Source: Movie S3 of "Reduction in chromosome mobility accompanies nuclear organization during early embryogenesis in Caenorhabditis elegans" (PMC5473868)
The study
The authors track a pair of homologous chromosomal loci in interphase nuclei of living embryos at several stages between 2 and 48 cells, and measure the distance between the two loci and how it changes with time.

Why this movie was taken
It is the representative tracking example for the 8-cell stage. A lacO repeat inserted in the genome is bound by GFP::LacI (green), expressed under the pie-1 promoter. Two strains with different insertion sites were used (AV221 and CAL0872); which one is shown is not stated. Single panel with tracking overlay: white dots mark the two lacO spots, the yellow dot marks the centre of the nucleus, and lines are the spots' trajectories (the meaning of the line colours is not stated). Spinning-disk confocal, nine planes 2 µm apart, tracked in 3D with Imaris. One time point every 20 s; printed clock (min:sec) 00:00 to 08:00. Scale bar 5 µm.

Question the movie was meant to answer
How do the two loci move within the nucleus at the 8-cell stage, and how does the distance between them vary over time?

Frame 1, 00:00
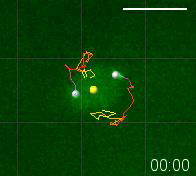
This is one interphase nucleus of an 8-cell embryo, carrying two homologous copies of a chromosomal locus, each marked by a lacO array. GFP::LacI, probably loaded into the egg from pie-1-driven expression in the mother's germline, binds the arrays as spots, while unbound protein glows faintly through the nucleoplasm. In early C. elegans embryos, cycles are short and alternate S phase and mitosis with little or no gap phase [PMC9641140], so chromatin has only minutes to move before it condenses again. Each locus normally jiggles by thermal and ATP-dependent motion, restrained by its chromosome fibre, crowding and contacts with the envelope. In other work on early embryos, homologous regions rarely align [PMC10941459], so the distance between them tests how freely chromatin explores the nucleus. Rotation or drift of the whole nucleus would move both spots without changing that distance.

At 00:00 the diffuse GFP::LacI fills a small, slightly oval nucleus of about 4.0 by 3.2 µm, consistent with a closed envelope that retains protein. The small size suggests early interphase, before the nucleus has grown. The homologues are unpaired, on opposite sides of the nuclear centre and about 3.5 µm apart in projection, so they already nearly span the nucleus; depth could add to this.

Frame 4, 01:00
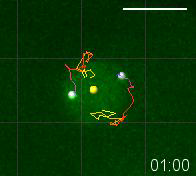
The nucleus is growing, and the two homologous loci move apart as it does. The region filled by diffuse GFP::LacI widens from about 3.6 to 4.6 µm in mean diameter and becomes rounder, while the loci's projected separation rises unevenly from about 3.5 to 4.2 µm, with a slight dip in between. After mitosis, nuclear import and added membrane enlarge early C. elegans nuclei [PMC9296133], and that is probably what happens here. The haze dims much less than the larger volume would predict, so the nucleus is probably still importing GFP::LacI.

The locus farther from the nuclear centre moves about half a micrometre outward. Its homologue first steps one way, largely steps back, then shifts outward, ending only about 0.3 µm away. Such reversals fit a constrained random walk of chromatin on top of the general expansion. Because both loci move away from the nuclear centre, in-plane rotation or drift cannot explain the widening. Tilting of the nucleus in depth could still add to it, since the projection hides that axis, but the growing nucleus gives the loci more room without it. The homologues show no sign of pairing.

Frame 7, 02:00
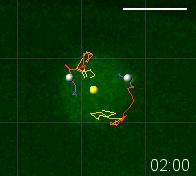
The nucleus keeps growing, to about 5.1 µm across, but the two homologous loci do not simply ride outward with it. Their projected separation dips from about 4.2 to 3.8 µm while the nucleus widens, then jumps to about 4.5 µm. The dip, from about 90% to under 80% of the nuclear diameter, shows that local chromatin motion, or tilting in depth, acts on top of growth.

Mobility differs sharply between the homologues. The locus that barely moved before makes three successive steps of about 0.4 to 0.7 µm in broadly the same direction, ending roughly 1.4 µm away. Its homologue shifts little at first, then about 0.3 µm outward, for about 0.5 µm in all, and stays at the nuclear rim. Contact with the envelope could restrain it, but nothing here marks such a contact.

Both loci turn around the nuclear centre in the same sense, but by roughly 40° and 8°. Some shared nuclear rotation is therefore possible, but in-plane rotation cannot explain the mismatch. The diffuse GFP::LacI still fills the whole nucleus and has lost little brightness, consistent with continuing interphase and import.

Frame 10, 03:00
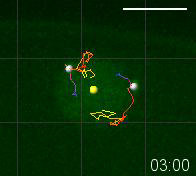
The two homologous loci now turn around the nuclear centre largely together, while also moving apart in a nucleus whose growth is slowing. During the first 20 s they make small shifts in opposite angular senses, with little change in spacing. Both then step about half a micrometre, each turning roughly 11° in the same sense as before. By 03:00 their net turns nearly match, at about 14° and 15°. This strengthens the case for shared nuclear rotation, though two loci could also match by chance. The last steps differ again, so local chromatin motion or tilting probably adds to it.

The nucleus widens only from about 5.1 to 5.4 µm, whereas the projected separation rises from about 4.5 to 5.2 µm, so growth explains perhaps half of the rise. The rest comes from chromatin moving toward the periphery or from the axis tilting into the plane. Both loci end some 0.3 to 0.4 µm farther from the centre, at the edge of the nucleus and almost a full diameter apart. Diffuse GFP::LacI now dims more clearly, probably from bleaching as well as dilution, but its boundary still marks the nucleus. From 02:40 the embryo's outer surface also comes into view beside the nucleus, so the cell or embryo is shifting too.

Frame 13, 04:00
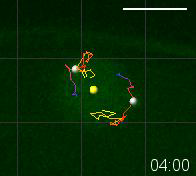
The nucleus now seems to carry both homologous loci largely as one body: their projected separation holds near 5.2 µm although each makes 20 s steps of about 0.4 to 0.7 µm. In the first step both shift toward the same side, and in the second both swing back in nearly the same direction. The diffuse nuclear GFP::LacI makes the same excursion, by about half a micrometre out and back, so the nucleus itself moves. In the return step the embryo's outer surface shifts nearly half a micrometre the same way, so part of this motion probably belongs to the whole cell or embryo rather than to microtubules pulling on the envelope. The line joining the loci also turns about 14°, in the same sense as before, strengthening the case for shared rotation.

The centre mark stays still while the nucleus moves, so distances and turns measured from it are less secure than the separation.

Nuclear growth has nearly stopped, at about 5.4 to 5.6 µm, and the widening between the loci pauses with it. The loci lie almost a full nuclear diameter apart, so the envelope may limit further separation for now, but small changes in depth remain hidden. They stay unpaired, and the persistent GFP::LacI haze fits continuing interphase.

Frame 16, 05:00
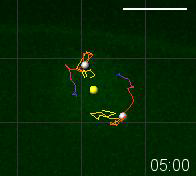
The nucleus probably continues to rotate while the homologous loci make smaller movements of their own inside it. The line joining them turns about 24°, by roughly 6 to 10° in each 20 s step and in the same sense as before, bringing the total since 00:00 to nearly 80°. This measure does not rely on the centre mark, and such persistence is hard to explain by two independent, constrained random walks. The embryo's outer surface keeps roughly the same orientation since it appeared at 02:40, so in-plane turning of the whole embryo is not the cause. Cytoskeletal forces on the envelope are a plausible driver, but neither is labelled here.

Rotation in the plane would leave the spacing unchanged, yet the projected separation drops from about 5.2 to 4.6 µm, rebounds to 5.0 and ends near 4.9. One locus steps inward by half a micrometre, largely recoils, then moves sideways, while its homologue slides about 1.3 µm along its arc and nearly stops. Tethered chromatin motion fits this, though tilting in depth could also shorten the projection. The nucleus stays about 5.5 µm across, so it does not shrink to bring the loci together. The approach is brief and far from pairing.

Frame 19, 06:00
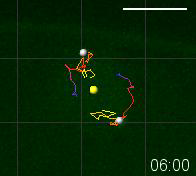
The homologous loci move apart to their widest projected separation so far, in a nucleus that has grown slightly more. In the first 20 s both loci shift roughly the same way, then both swing back, with separation rising only from about 4.9 to 5.3 µm. The embryo's outer surface shifts in the same sense both times, though less, so movement of the whole cell or embryo probably contributes. In the last step the loci move in largely opposite directions, each by about 0.7 µm, and the gap jumps to about 6.0 µm. In-plane rotation or drift cannot do that, and the jump is too abrupt for gradual nuclear swelling alone. Local chromatin motion or a tilt into the image plane is the likelier cause.

The faint GFP::LacI haze is now about 5.9 µm across, up from about 5.5 µm at 05:00, so the two loci sit at opposite rims of the nucleus. Slow growth probably made room for the new maximum, and the envelope probably sets its limit.

The line between the loci turns by roughly +1°, −3° and +11°, a net 9° in the earlier sense, so any shared rotation has become irregular. The loci remain unpaired.

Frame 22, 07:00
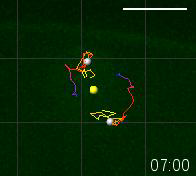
The homologous loci fall back from their 06:00 extreme while the nucleus stays large, so the change comes from how the loci sit inside it. Their projected spacing shrinks steadily from about 6.0 to 5.8, 5.3 and 5.0 µm, still far from pairing, whereas the very faint GFP::LacI haze remains about 6 µm across. One of the two loci that had jumped outward contributes most. It first moves about 0.8 µm sideways, then doubles back and inward by more than 0.8 µm, and finally shifts only 0.25 µm. Such recoil fits chromatin held by its own fibre and surroundings. Tilting of the nucleus in depth could also shorten the projection, and chromosome condensation is not reported by this marker.

In the middle step both loci share a sideways shift of at least half a micrometre, probably another displacement of the whole nucleus. The line joining them turns about +9°, −4° and +2°, a net 7° in the earlier sense. Any shared rotation therefore remains weak and irregular, although the total turn since 00:00 now exceeds 90°.

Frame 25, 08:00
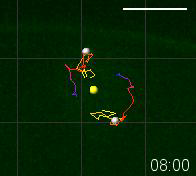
The homologous loci separate again, nearly regaining their 06:00 maximum, so the previous approach was not the start of pairing. Their projected spacing jumps from about 5.0 to 5.9 µm in 20 s, dips to 5.6 and returns to 5.9. In the first step both move outward by 0.5 to 0.6 µm in strongly diverging directions, which in-plane drift or rotation cannot produce. Later, one locus makes another 0.5 µm step while its homologue barely moves, as expected if each fibre fluctuates locally. Tilting in depth could still contribute.

The line joining them turns by no more than about 4° in any step, with no net advance, so any shared rotation has stalled near 90° in total.

Over eight minutes the loci range from about 3.5 to 6 µm apart, unpaired throughout. The nucleus grows over the same time from about 3.6 to roughly 6 µm, mostly in the first two to three minutes, so the loci end as they began, close to a full nuclear diameter apart. Growth thus accounts for the overall widening, while local chromatin motion or tilting supplies the fluctuations around it. The last trace of diffuse GFP::LacI still outlines the nucleus, with no sign of envelope breakdown.

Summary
The movie follows one 8-cell-stage nucleus whose two homologous loci are marked by GFP::LacI bound to lacO arrays. Unbound GFP::LacI fills the nucleus and shows it growing. Its mean diameter rises from about 3.6 µm (00:00) to 4.6 µm (01:00), 5.1 µm (02:00) and 5.4 µm (03:00), then slowly to roughly 6 µm. The last values are less certain because the haze is faint.

The loci start about 3.5 µm apart in projection and separate to about 4.5 µm by 02:00 and 5.2 µm by 03:00–04:00. They dip to 4.6 µm before 05:00, reach 6.0 µm at 06:00, return to 5.0 µm at 07:00 and end near 5.9 µm. They never pair, and stay about 80–105% of the nuclear diameter apart.

The line joining them turns about 85–90° by 06:00, then only about 5° more. Persistent turning in one sense suggests nuclear rotation. Abrupt changes in spacing suggest local chromatin motion, tilting, or both. Some shared swings coincide with movement of the diffuse nuclear signal or of the embryo's outer surface, so they belong to the nucleus or the whole embryo. The haze dims strongly, probably by dilution and bleaching, but persists to 08:00 without sign of envelope breakdown.

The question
Largely answered in projection. Both loci move in uneven steps of up to almost 1 µm per 20 s, with reversals and shared shifts. Their separation rises from about 3.5 to 5.9 µm, about 1.7-fold, matching the growth of the nucleus, with fluctuations approaching 1 µm within 20 s. The frames at 00:00, 02:00 and 04:00 show widening with growth and turning; 06:00, 07:00 and 08:00 show the maximum, recoil and renewed separation in a nucleus that hardly changes. In-plane rotation can explain the turning but not the changing distance. Projection gives only a lower bound on the 3D distance and cannot separate chromatin motion from tilting. One nucleus cannot establish what is typical: in the companion 2- and 4-cell movies the nuclei also grow, but the loci there are often only 1–3 µm apart, so growth permits separation without forcing it.

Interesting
1. The nucleus may rotate and then stall. The axis between the loci turns roughly 14° per minute until 06:00, then hardly at all. The embryo's outer surface, visible from 02:40, does not turn with it, and the slightly oval nuclear outline turns loosely in the same sense, which is weak support. Cytoskeletal forces might drive and later release or restrain it. Confidence is moderate for rotation, low for mechanism. Photobleached marks on a labelled envelope, centrosome imaging and mild dynein depletion would test it.

2. Nuclear growth may set the loci's separation by carrying chromatin near the rim outward. Confidence is high that the nucleus grows, moderate that this causes the overall widening. Early nuclei need nuclear pore components and import to expand [PMC9296133], so slowing import while tracking the loci against an envelope marker in 3D would decide: separation should shrink in proportion.

3. The loci may approach again after the movie. The shading of the drawn tracks follows time, and its latest stretches are inner loops the loci have not reached by 08:00, so spacing probably falls to about 3–4 µm later. Confidence is moderate for the approach, since no frame shows it, and low for a cause such as condensation or random motion. Longer imaging with histone and envelope markers would test it.

